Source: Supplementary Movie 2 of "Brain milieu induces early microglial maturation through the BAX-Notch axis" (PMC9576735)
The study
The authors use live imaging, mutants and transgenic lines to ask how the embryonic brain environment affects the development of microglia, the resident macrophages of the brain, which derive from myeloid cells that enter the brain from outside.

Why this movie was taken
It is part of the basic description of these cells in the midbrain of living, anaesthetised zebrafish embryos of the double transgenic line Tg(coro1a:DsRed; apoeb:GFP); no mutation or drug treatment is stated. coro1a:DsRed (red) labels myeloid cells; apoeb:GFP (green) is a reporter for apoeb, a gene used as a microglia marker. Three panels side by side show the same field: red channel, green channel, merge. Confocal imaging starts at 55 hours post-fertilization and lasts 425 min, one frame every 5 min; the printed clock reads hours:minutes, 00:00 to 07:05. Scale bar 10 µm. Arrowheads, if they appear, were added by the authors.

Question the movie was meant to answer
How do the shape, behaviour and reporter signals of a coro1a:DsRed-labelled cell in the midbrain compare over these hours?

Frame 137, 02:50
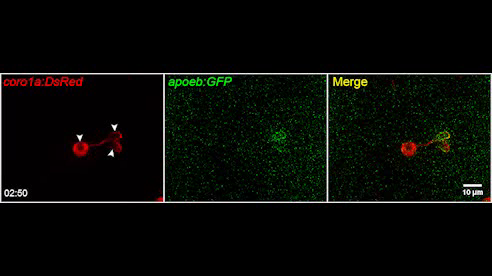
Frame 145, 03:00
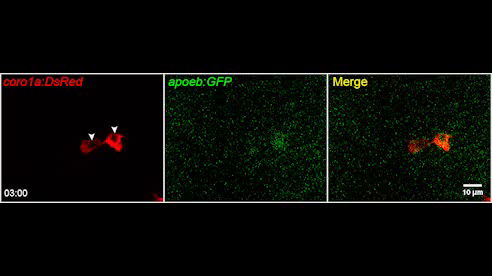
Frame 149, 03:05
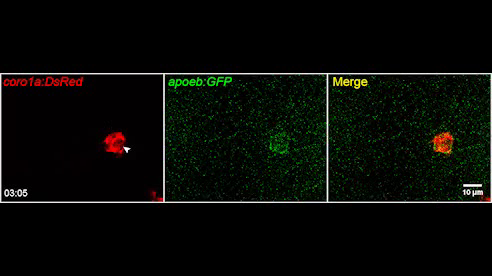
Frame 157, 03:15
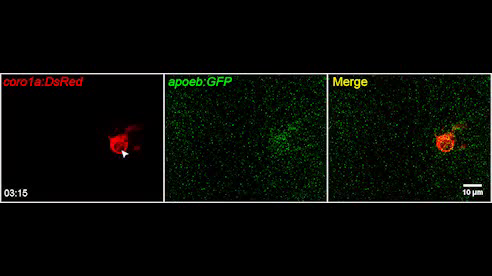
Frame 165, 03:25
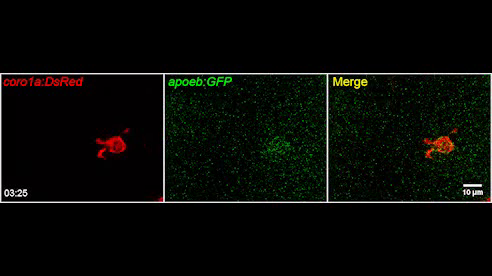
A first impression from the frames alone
Whole-cell apoeb:GFP appears exactly when the cell occupies a new site, so onset may partly reflect where it can be detected. Seen: GFP is clear only over the arm tip at 02:50 while the DsRed-brighter body shows little. At 03:00 the rear lobe still has little, and at 03:05 the whole cell, now at the tip site, shows GFP. The GFP speckle also looks denser in the part of the field the cell moves into. Inference: a reporter already present throughout the cell could become detectable on entering a shallower or better-detected spot, giving a false switch-on. This competes with real activation and with GFP-bearing material at the tip. Subtracting local background, as the notes did, does not correct a multiplicative difference in detection. The later brighter GFP at the same site (06:40-07:05) is harder to explain this way.

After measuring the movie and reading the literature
A microglia marker's apparent jump partly tracks position
In one filmed cell, a green microglia marker seemed to switch on as the cell shifted about 20 micrometres, but the background is already nearly twice as bright at the new spot and the cell was measurably green nearly two hours earlier at the old spot, so the move may explain the sudden step but not the whole rise.

This rests on one cell, one movie and one relocation. The deciding test, whether background green measures detection or is added tissue signal, cannot be run on this file.

A young DsRed-labelled myeloid cell in the zebrafish midbrain appears to turn on a microglia reporter, apoeb:GFP, as it shifts about 20 µm at about 03:00. The first reader asked whether the place, rather than the cell, changed.

The event is seen. At 02:50 the arm tip is three times brighter in green than the same pixels in 34 cell-free frames, while the redder body is dim. By 03:05 the whole cell is green; across the move GFP rises 2.3-fold and DsRed 1.2-fold. The gradient is seen too: cell-free green is 1.86 times higher at the new site, and was before the cell arrived.

'Appears exactly when' is wrong. In 4 of 4 time points at 01:05-01:20, at the old site, the cell is about three to four times its null. DsRed also brightens then, so rounding or a depth change may contribute. Even the first 55 minutes average 1.66 times null, so no clean negative start was found.

How much of the step is position? Divided by same-pixel background there is none: 2.63 before, 2.62 after. An interpolated background leaves 1.43-fold. Position could therefore account for much or all of the step if background reports detection. The paper's stills show diffuse green over the lateral midbrain; if the gradient is such tissue signal, the step is genuine.

Position alone does not explain the whole history. Signal over null rises at the old site (1.66 to 2.63) and late at the new one (2.33 to 2.99), but not smoothly: it peaks, flattens, dips after the move, then climbs. Tip-to-body excess exceeds the gradient in 2 of 5 time points; after allowing for thin processes being greener per DsRed, only 02:50 clearly does. Wrapped green material is untested.

The other movies opened carry no apoeb:GFP. Supplementary Fig. 1j (one cell) has the same weakness; Supplementary Fig. 2i (one cell), GFP+ in a haze-free field, supports real onset. I found no position control in the passages read. Position- and depth-dependent loss is well known.

Verdict: a caution about timing in one cell, not evidence of a false switch-on. Raw z-stacks and stationary cells would settle it.

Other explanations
1. Real activation near 03:00, with the gradient being tissue GFP haze (about 25%). For: strong diffuse green over lateral midbrain lobes in this line, which would make subtraction the right correction; DsRed rises only 1.2x. Against: already GFP+ at 01:05-01:20 in 4 of 4 time points.

2. Pure detection artefact with constant reporter (about 10%). Against: changes at both sites and tip excess. For: depth at fixed x-y is unknown; DsRed rises with GFP at 01:05-01:20 and the two correlate at r=0.74 before 02:45 (0.11 after).

3. GFP distribution or cell geometry (a contributor, about 50%). Processes have higher GFP/DsRed than bodies (0.22 v 0.11 before; 0.28 v 0.20 after). Gradient x geometry gives about 2.5-3.5x. At 02:50 the interval [4.4-11.6] lies above this; at 02:55 [2.7-7.1] overlaps it, so the unexplained excess rests on 1 time point. A membrane tag is untested; the passages read name none.

4. GFP-bearing material or tissue GFP wrapped by the tip (about 20% as contributor). Cannot be separated from rival 3 without z-stacks.

5. Red bleed-through: not excluded for the low 00:00-00:55 signal; the corner object argues against a large share.

6. Noise, arrowheads, repeated frames: not the cause, given same-pixel nulls and arrowhead masking. The 00:40 frame has lost colour and reads 0.74 of normal green, outside the window.

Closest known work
Nearest opened: PMC9576735 (source), same movie and gradual-onset claim, no test of position. What is left as new is only the measurement, in this one cell, that the 03:00 step equals the field gradient and that GFP precedes the move.

PMC3878336 (opened): attenuation is a multiplicative local tissue factor, corrected in fixed 72 h zebrafish embryos with two views. Same principle; no time-lapse.

PMC11456528 (ProDiVis, opened): confocal signal falls with depth (up to about 70%) and is normalised to a reference channel. Same principle; fixed cell clusters, no moving cell.

PMC9386030 (dock8, opened): apoeb by in situ hybridisation at 4 and 6 dpf and macrophage motility; no apoeb:GFP onset movie in the passages read.

Search results only, not opened: PMC8822359, PMC8501082.

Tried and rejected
Ring background around the cell: too wide for a steep gradient, replaced by same-pixel cell-free nulls. Interpolated background: leaves 1.43x [1.20-1.72], so 'no step' depends on the background estimate. Normalising by both background and DsRed: the value falls across the move (1.46±0.10 to 1.18±0.03), which suggests either over-correction or no step. GFP/DsRed against x within each site: no significant slope, range too small. Arm pixels by x after the move: a weak rise from 16 at x=95-103 to 25-32 at x=125-140, but the oldest side (x=60-95) reads 21.6±7.8 on 35 pixels and does not fit a clean gradient. Corner object per frame: too noisy. Late-rise slope at the new site is +0.029±0.006 per h to 07:05 but +0.017±0.007 without the last six time points.

